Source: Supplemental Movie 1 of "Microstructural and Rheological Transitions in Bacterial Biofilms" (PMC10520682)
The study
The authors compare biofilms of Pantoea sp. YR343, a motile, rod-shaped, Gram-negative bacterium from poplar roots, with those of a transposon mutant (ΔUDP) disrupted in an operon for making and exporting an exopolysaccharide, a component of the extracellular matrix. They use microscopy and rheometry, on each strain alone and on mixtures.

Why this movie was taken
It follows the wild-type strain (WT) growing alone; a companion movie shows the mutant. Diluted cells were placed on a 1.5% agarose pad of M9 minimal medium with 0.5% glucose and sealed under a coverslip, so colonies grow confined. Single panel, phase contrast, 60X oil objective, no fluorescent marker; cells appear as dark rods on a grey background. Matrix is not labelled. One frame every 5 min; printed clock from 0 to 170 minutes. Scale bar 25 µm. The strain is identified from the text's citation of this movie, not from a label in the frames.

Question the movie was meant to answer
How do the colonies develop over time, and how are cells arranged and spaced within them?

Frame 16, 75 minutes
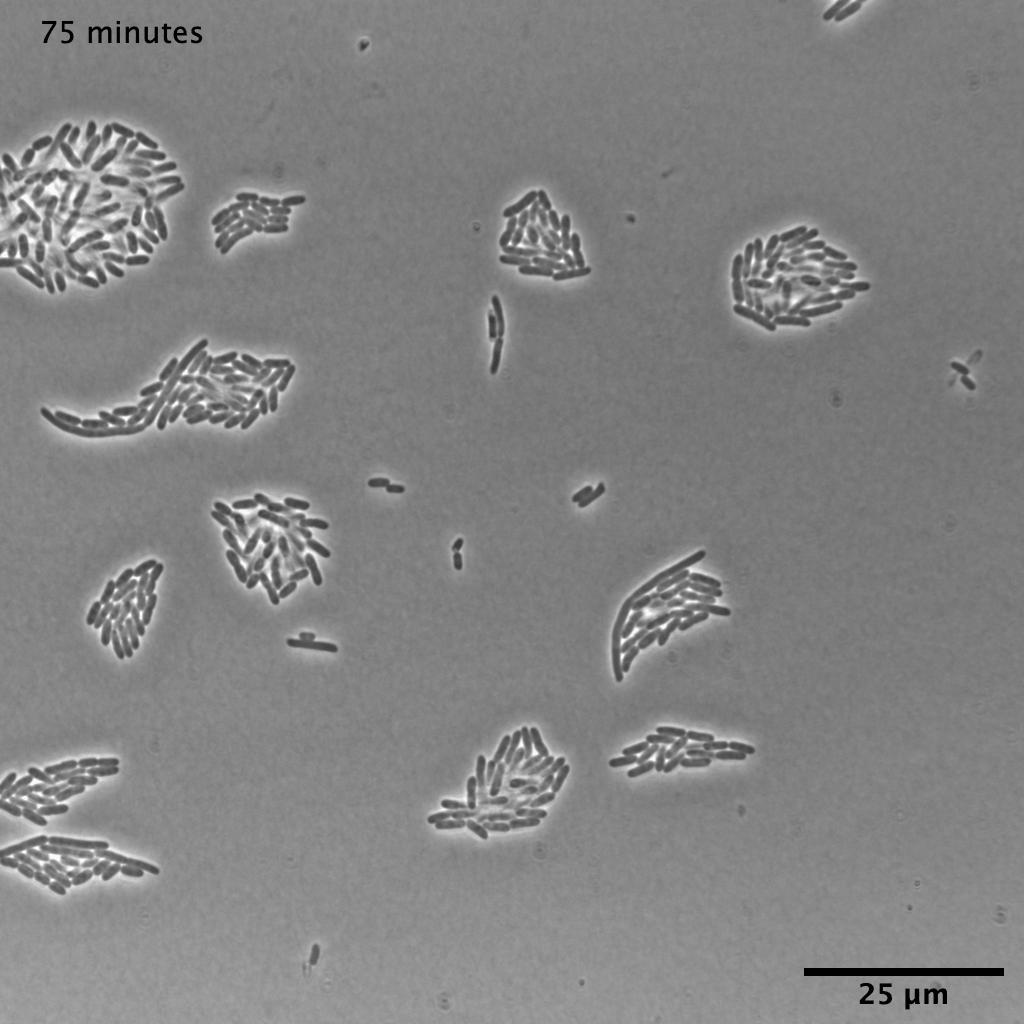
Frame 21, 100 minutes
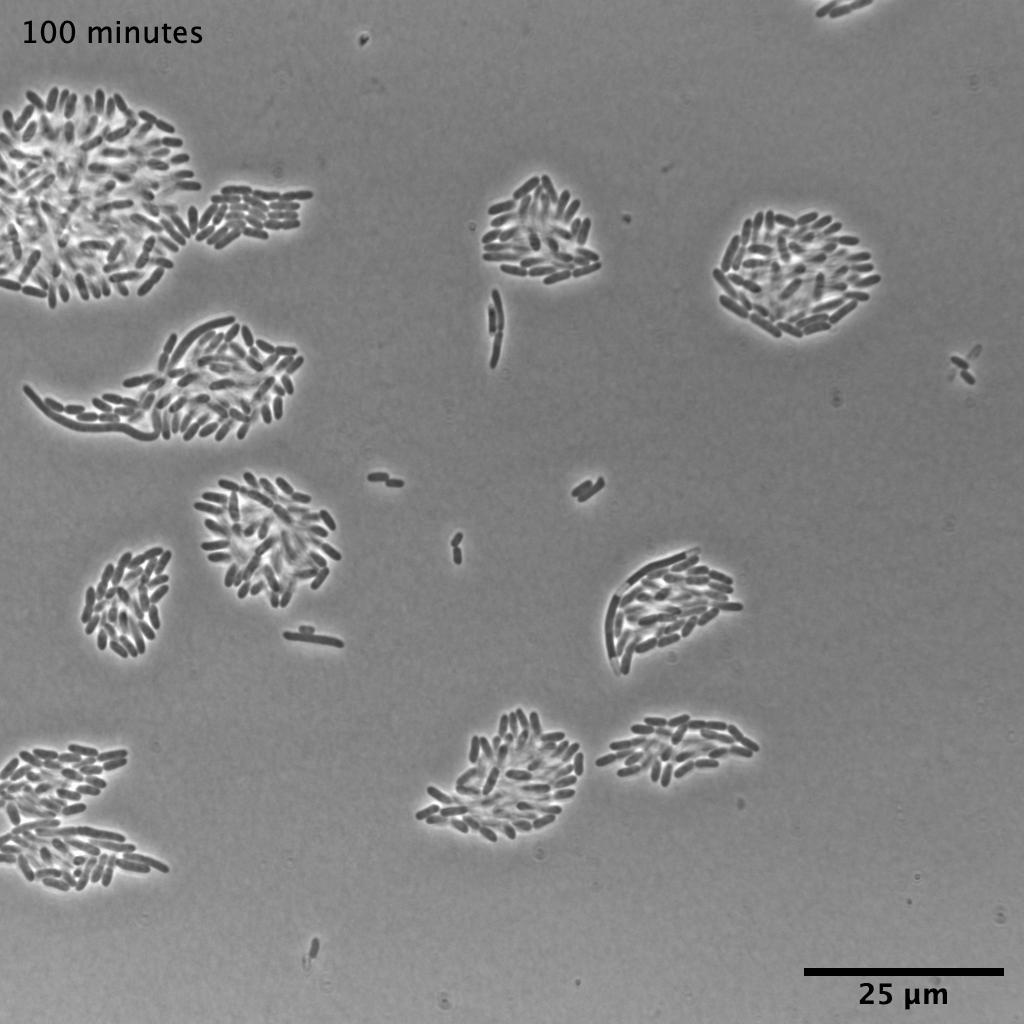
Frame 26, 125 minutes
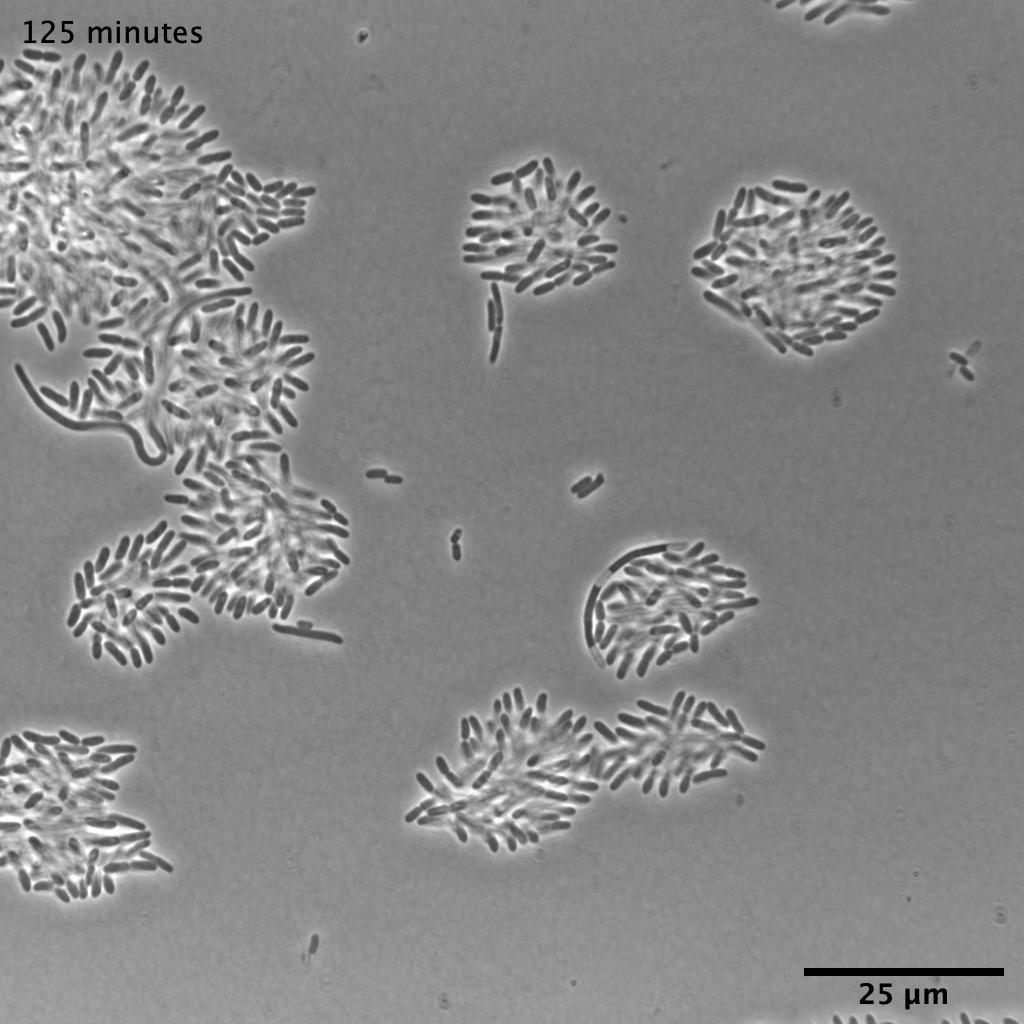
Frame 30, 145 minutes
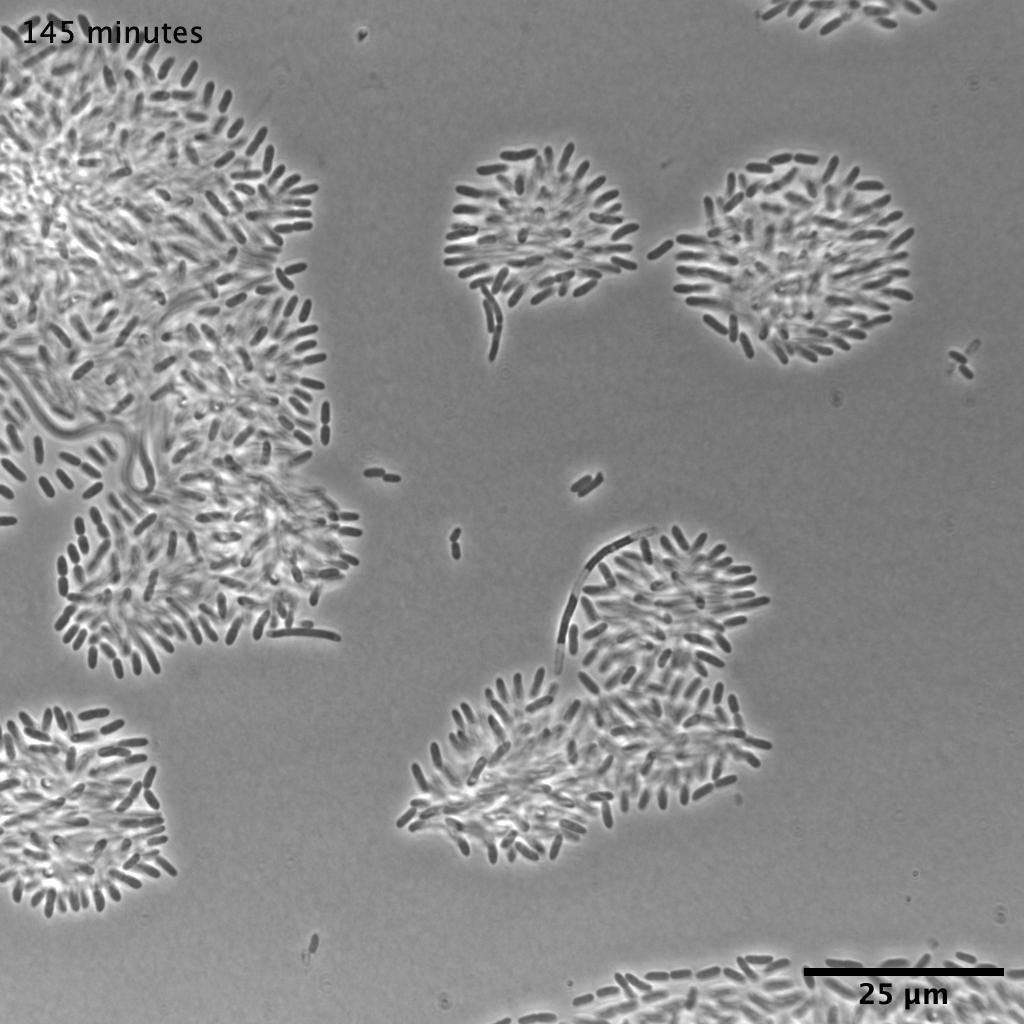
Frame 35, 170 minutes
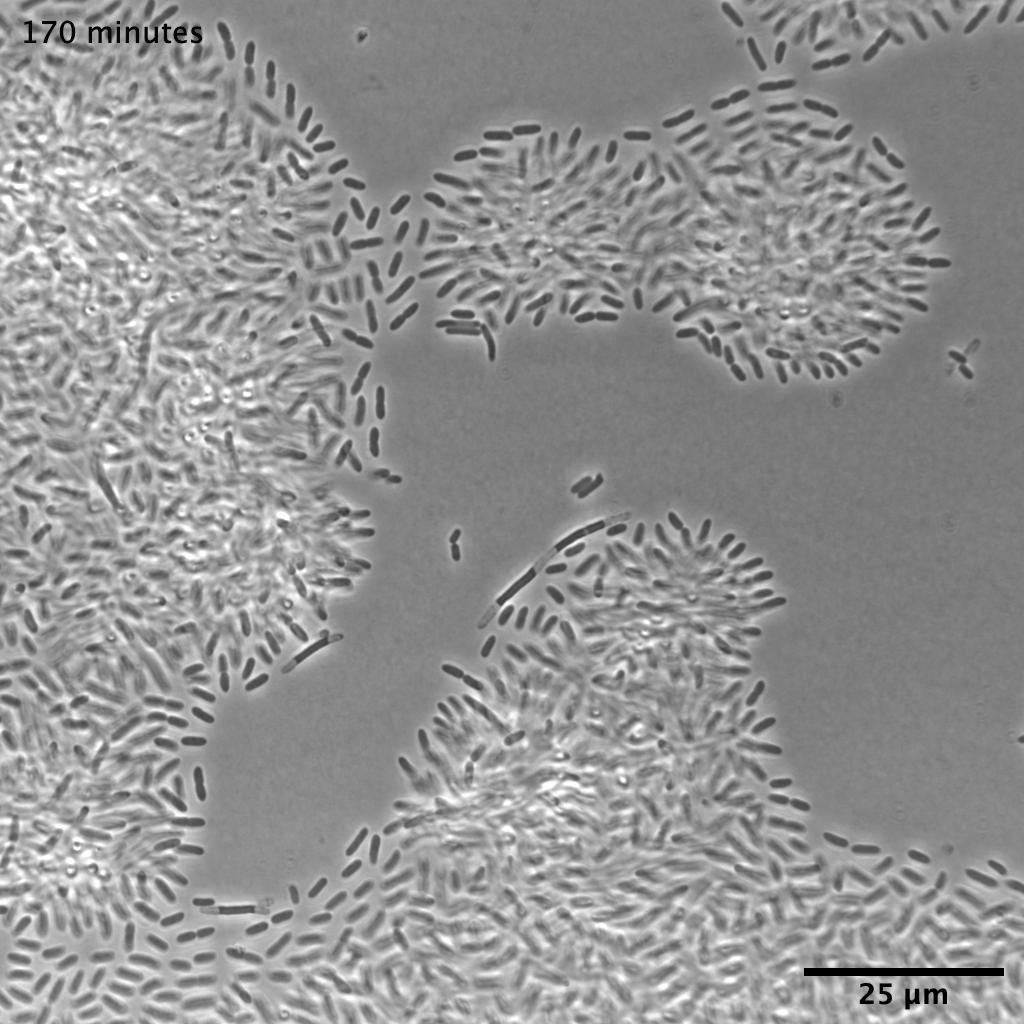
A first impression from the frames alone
Single rods stand in the gap just before two colonies join. Seen: shortly before several mergers, one or a few separate rods appear in the clear gap ahead of both fronts (about 105–115 minutes at the merged colony, 145 at the upper families, 160–170 near the main mass). Several lie across the gap or along the edge. Plain contact pushing would not need detached outrunners at repeated sites. Inference: an invisible matrix or liquid halo around each colony may meet first and draw or lubricate rods into the gap. Motility or loose edge cells meeting by chance could also do it.

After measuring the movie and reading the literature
Some loosened bacterial colonies speed up before joining
Single bacteria do stand in the gap before some colonies join, but loose bacteria are about as common on open edges; in 4 of 10 wild-type mergers in one field, all late, the gap shrank by about 5 micrometres in the last frame before joining, and only two of these stand clear of other fast movement or the frame edge.

What could not be tested comes first: nothing labels matrix or liquid, frames are 5 min apart, there is one wild-type field and no non-motile strain. Cause is therefore open.

Single rods do stand in the gap late in the movie at the upper pair and between the main mass and the upper-middle family, two of the four sites named. At 105-115 min most claimed outrunners are edge rods within about a cell width of their own colony, and the fan-shaped family joins without a clear free rod.

Loose rods are about as common on open edges. At 135-150 min, 8 of 38 facing rods and 23% of 346 open-side rods are more than 1.25 um from a neighbour; at 155-170 min the open side has more. At a looser 1.0 um cut the facing side has a modest excess, about 22 of 38 against 43%, so a small effect is not excluded. Known loosening of wild-type colonies as matrix accumulates is the simplest account.

Front speed gives a further lead. Of 10 wild-type mergers, 4 closed by 4.9-5.4 um in the last measured frame, all among the five after frame 29; the other six closed by 0.5-2.5 um. Two are clean. At the upper pair the gap fell from 6.6 to 1.7 um, one rod leading, while the right colony's far edge moved 5 px. At the main mass and upper-middle family it fell from 9.9 to 4.5 um while open strips of the main mass moved 3-4 px. The other two involve the bottom colony. There, other strips of the front were also moving 1.6-4.5 um per frame, and one site lies near the frame edge. Open fronts elsewhere also had fast stretches (90th percentile up to 3.75 um).

The mutant contrast is suggestive, not decisive. Facing and open fronts advance alike and the last step has a median of 0.6 um, but 2 of 33 sequences contain drops above 4 um, and one of two in another search drops 8 um. These may be labelling errors; I did not inspect them. The co-culture effect is weak at most.

Joined wild-type necks are concave with rods along them, so I infer fluid pools coalescing under the pad, at about 45%, against general late acceleration, motility or chance. I found no mention of merging in the source passages, figures and supplement text examined. The nearest theory opened treats single colonies.

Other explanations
1. Late general acceleration, with a few fast stretches on all edges. Supported by open 90th percentiles of 2.0-3.75 um at frames 32-34 and the bottom colony's strips. Against: at the main mass open strips moved 3-4 px while the facing gap closed by 5.4 um. About 30%.
2. Flagellar motility or attraction towards the neighbour. The strain is motile and one rod moved about 4 um in 5 min; against: no free swimmers seen, several edge rods advance together. About 15%.
3. Chance or segmentation: one protruding rod sets the minimum gap. True in part for the upper pair, where one rod leads the jump; left-colony edge rods also advanced, by roughly 2 um by eye. About 10%.
4. Invisible matrix halo meeting first (first reader): one form of the fluid explanation; the phase halo is optical and no matrix edge can be seen. Untested.

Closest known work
Nearest opened: PMC6491038 (passages): thin-film theory with osmotic uptake, capillarity and matrix swelling; same physics for single colonies; left as new would be an interaction between two neighbours before contact.
PMC10520682 (source; opened in passages): same colonies, reports loosening with matrix; not merging.
PMC8481357 (opened, passages): Flavobacterium microcolonies move and merge by gliding; same outcome, different cause.
PMC4208374 (opened, passages): E. coli microcolonies confined under agarose; same geometry, mechanics of single colonies.
PMC4616241 (abstract only): water surface tension restrains B. subtilis colonies until breached.
PMC10673007 (abstract only): coalescence of confined drops; physical analogue.
PMC5569112 (abstract only): matrix osmotic pressure swells V. cholerae biofilms.

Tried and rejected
Rod count in a check gave no output; its rerun picked up out-of-focus interior rods and was not used. The first facing/open test showed more spaced rods at short ray distances, but rays crossed notches between neighbouring edge rods; replaced by a smooth outline. Front advances at small gaps in a check are inflated by merged outlines; the capped version is used. dUDP pair searches found 2, 0, then 33; some sequences there widen abruptly (6.6 to 10.8), a sign of label changes, but none was inspected. My earlier statement that bridging far exceeded open advance was too strong for the bottom colony and is withdrawn. A search for capillary self-organization returned no matching paper.

